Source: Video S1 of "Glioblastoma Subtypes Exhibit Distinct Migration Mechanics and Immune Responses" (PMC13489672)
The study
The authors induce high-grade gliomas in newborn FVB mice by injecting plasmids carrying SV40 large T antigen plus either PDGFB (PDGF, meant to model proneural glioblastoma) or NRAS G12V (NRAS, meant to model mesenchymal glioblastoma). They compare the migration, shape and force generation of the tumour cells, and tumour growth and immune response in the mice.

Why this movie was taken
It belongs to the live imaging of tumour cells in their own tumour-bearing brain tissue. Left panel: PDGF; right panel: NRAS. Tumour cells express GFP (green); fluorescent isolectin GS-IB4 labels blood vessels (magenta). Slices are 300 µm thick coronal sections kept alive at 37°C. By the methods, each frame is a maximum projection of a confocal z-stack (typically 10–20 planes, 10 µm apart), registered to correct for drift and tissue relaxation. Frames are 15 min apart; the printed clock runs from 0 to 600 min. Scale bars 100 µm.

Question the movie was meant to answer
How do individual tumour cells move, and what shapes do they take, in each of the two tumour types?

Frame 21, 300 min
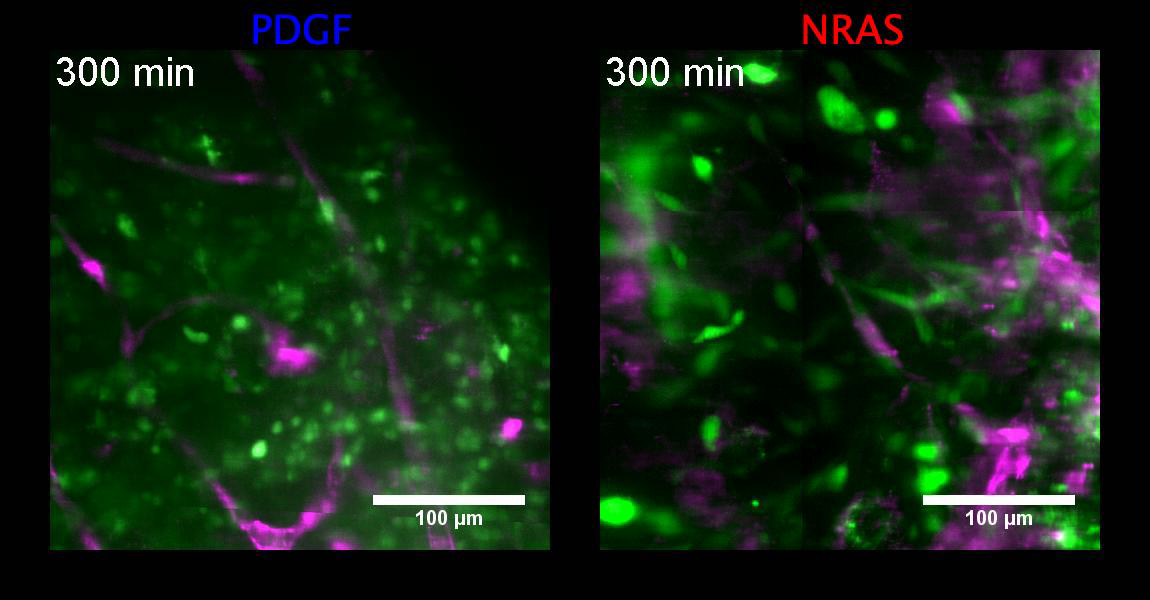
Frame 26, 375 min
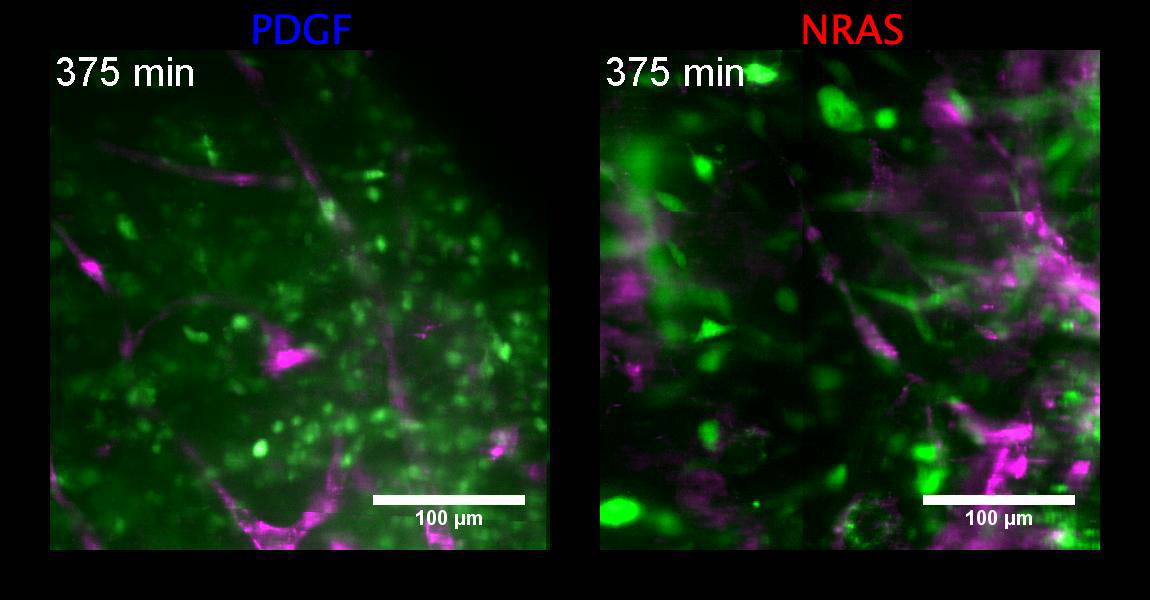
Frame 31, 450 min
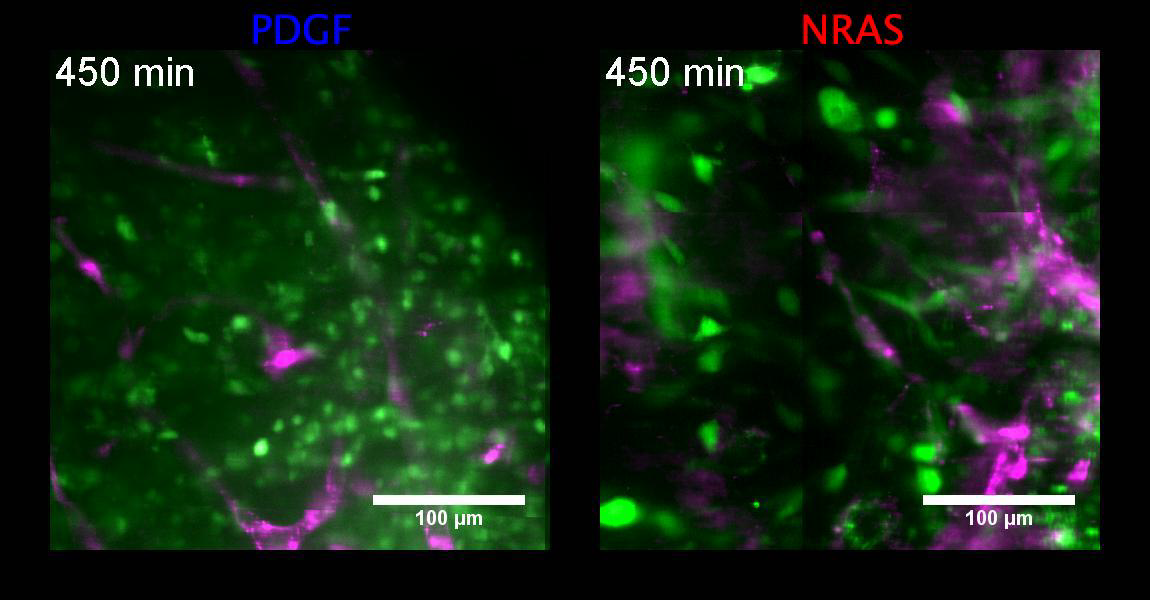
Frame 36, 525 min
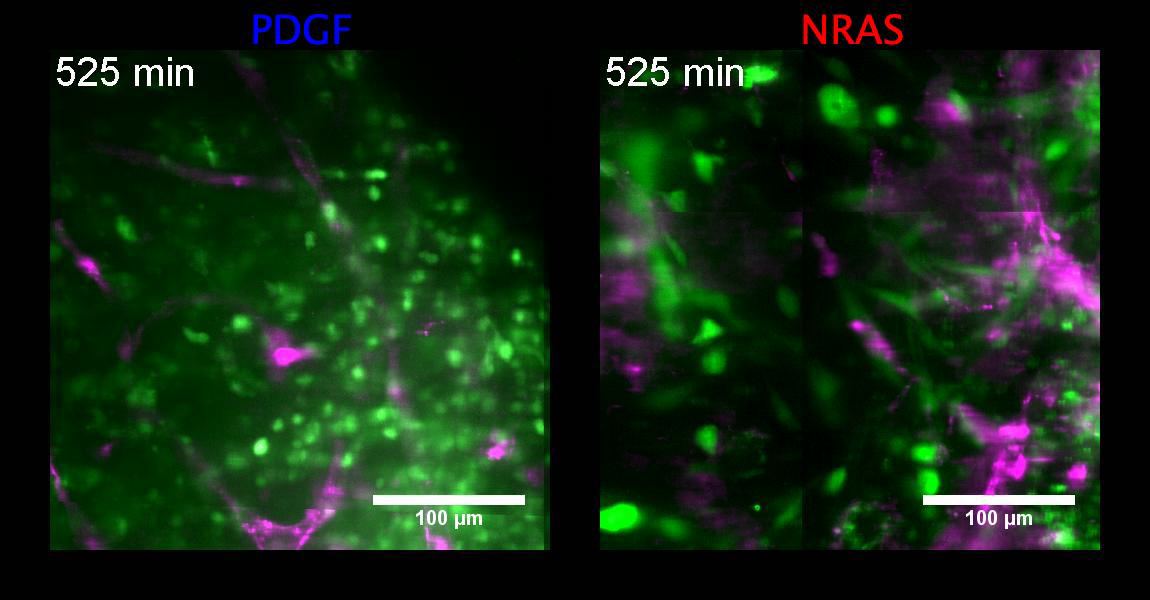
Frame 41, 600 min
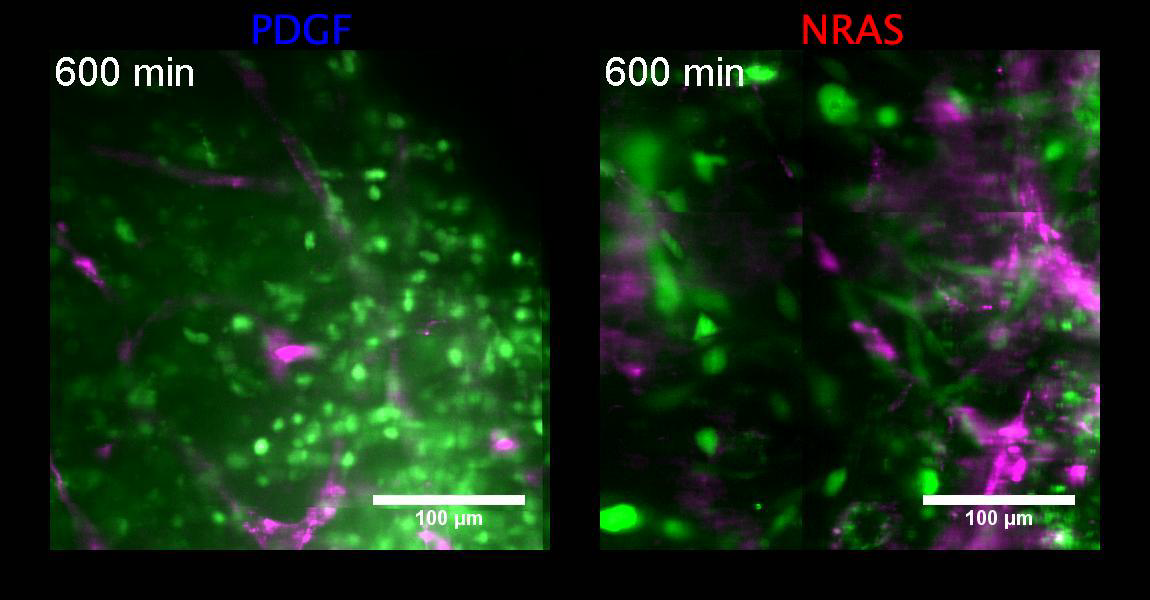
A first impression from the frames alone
A roaming, probably myeloid cell stops at one GFP-positive body and spreads and contracts there for about five hours. Seen: the lectin-positive cell jostles and drifts until 285 min. From 315 min its lectin splits into a bright compact part and a dim zone around a GFP-positive body. It then alternates between bar, spread and compact forms at that site until 600 min, and the zone is conspicuous again at 540 min. The GFP body is not displaced, and a second lectin-positive spot nearby stays put, so drift does not explain the change. Inference: the cell switches from searching to a lasting, selective contact, possibly inspection, failed or partial engulfment, or trogocytosis of tumour material. Projection means the two could lie at different depths.

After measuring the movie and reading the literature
A probable immune cell spreads over tumour cell
In one slice of mouse brain tumour, the outline of one wandering non-tumour cell, possibly a microglial cell or macrophage, nearly doubled over a tumour-cell body and kept changing shape there for about five hours without visible eating; whether the two touch is unknown, and similar lasting contacts are already described in living fish.

This is one cell at one GFP body in one slice. Whether the two touch, what the cell is, and whether it prefers tumour cells could not be tested: the movie is a maximum projection of 10 µm planes without an immune marker.

What is seen: the isolectin meant for vessels also marks a round, motile cell near the right edge of the PDGF panel. For 4.5 hours it wanders within about 20 µm with an outline of 254 ± 17 µm². A GFP-positive body lies to its lower left. At 285 min the cell elongates toward this body. By 315 min its lectin shows a bright compact part and a dim zone over the body; from 330 to 570 min the outline averages 458 ± 20 µm². The bright part alternates between a spot and a bar up to 22 µm long, which also reaches a second GFP body. In the last two frames the outline shrinks. Frame-to-frame drift is near zero, and GFP leaking into the lectin channel does not explain the overlap in the frames measured. The first reader's description holds.

What speaks against the interpretation: the cell does not switch from roaming to stopping on arrival; its mean step was already about 3 µm in frames 11-19, as after contact. It lay over the same position at 60 min without spreading, so one of two overlaps led to spreading. About half of random positions here lie within 8 µm of a GFP body. Summed lectin rises at 285 min, and the bright part crosses the dim zone within one frame, so two overlapping cells or a change in depth remain possible. Another lectin-positive structure also changes shape slowly.

Engulfment is not supported: the main GFP body does not move or dim, and the cup-like arc is centred about 6 µm off it. The second body fades, but had begun to before contact.

In S2, a double-labelled body stays attached to a tumour cell for hours; this is not the same sequence. S3 was only sampled; S4 is a simulation.

The source paper uses the lectin only for vessels, and Fig. S4 plots only tumour-cell motility and shape. The nearest known result is zebrafish microglia flattening on single glioma cells for hours without eating them; wrapping around AKT1-positive cells is also known. Only the setting is new. The authors' unprojected stacks could test contact.

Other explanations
(a) Chance overlap, cell above or below the tumour cell, shape change unrelated to it: about 25%. For: 46-57% of random positions lie within 8 µm of a GFP body; overlap at 60 min without spreading; slowing predates contact; another lectin-positive structure, at (290, 355), also changes shape slowly. Against: spread begins on arrival and lasts.
(b) Two lectin-positive cells, or one changing depth: about 15%. For: between frames 22 and 23 the bright part moves about 19 µm to the other side of the dim zone, which stays over the body, and summed lectin rises about 27% at frame 20. Against: bright and dim parts stay joined throughout. Not testable without z-stacks.
(c) General focus or registration effect: about 5%. For: GFP and background rise through the movie. Against: the change is local; the structure at (290, 355) keeps 730-790 µm².
(d) Engulfment or trogocytosis: about 5%. For: a partial lectin arc; the second body lost contrast (87 to 42 to 35). Against: the arc is off-centre; the main body neither moves nor dims; the second body had been fading since about frame 14 and is at the 7th percentile (mid) and 16th percentile (late) of 101 bodies.
A non-myeloid lectin-positive cell is possible under any of these.

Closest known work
Nearest: PMC5124743 (opened): zebrafish microglia flatten against single U251 glioma cells and keep that position for hours while slightly moving, without phagocytosis. Same: form and duration. Differs: host, xenograft, genetic label, proven identity. PMC6685703 (opened): zebrafish microglia flatten and wrap around AKT1-positive cells for long periods, with similar responses to HRASV12; it cites Bayerl, Resende and Ricard (2016, not opened) for such contacts, and says they were seen in mouse models. PMC7982483 (opened): tabulates IB4-Alexa 568/594 as live microglial label in 300 µm slices. PMC9306864 (abstract only): amoeboid, less phagocytic microglia near HRasV12 cells. Left as new: only the setting, one cell in an ex vivo PDGFB/large-T mouse tumour slice seen with a vessel dye.

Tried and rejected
GFP bleed-through into red: rejected as full explanation. Drift: not detected by global and local phase correlation, although a 9 px creep of the second lectin spot shows the local test is coarse. Slowing on arrival: rejected, since the cell was already slow in frames 11-19. GFP loss or uptake from the main body: not found; the second body's fading lies near the low end of the field but began before contact. A lectin ring centred on the GFP body: not found. Green rims on the saturated lectin cell are video-compression ringing, so GFP inside the lectin mask was not used as a test of uptake. In S2, tracks of compact lectin bodies were too mixed (many GFP-positive, many static) for a stop-frequency count.

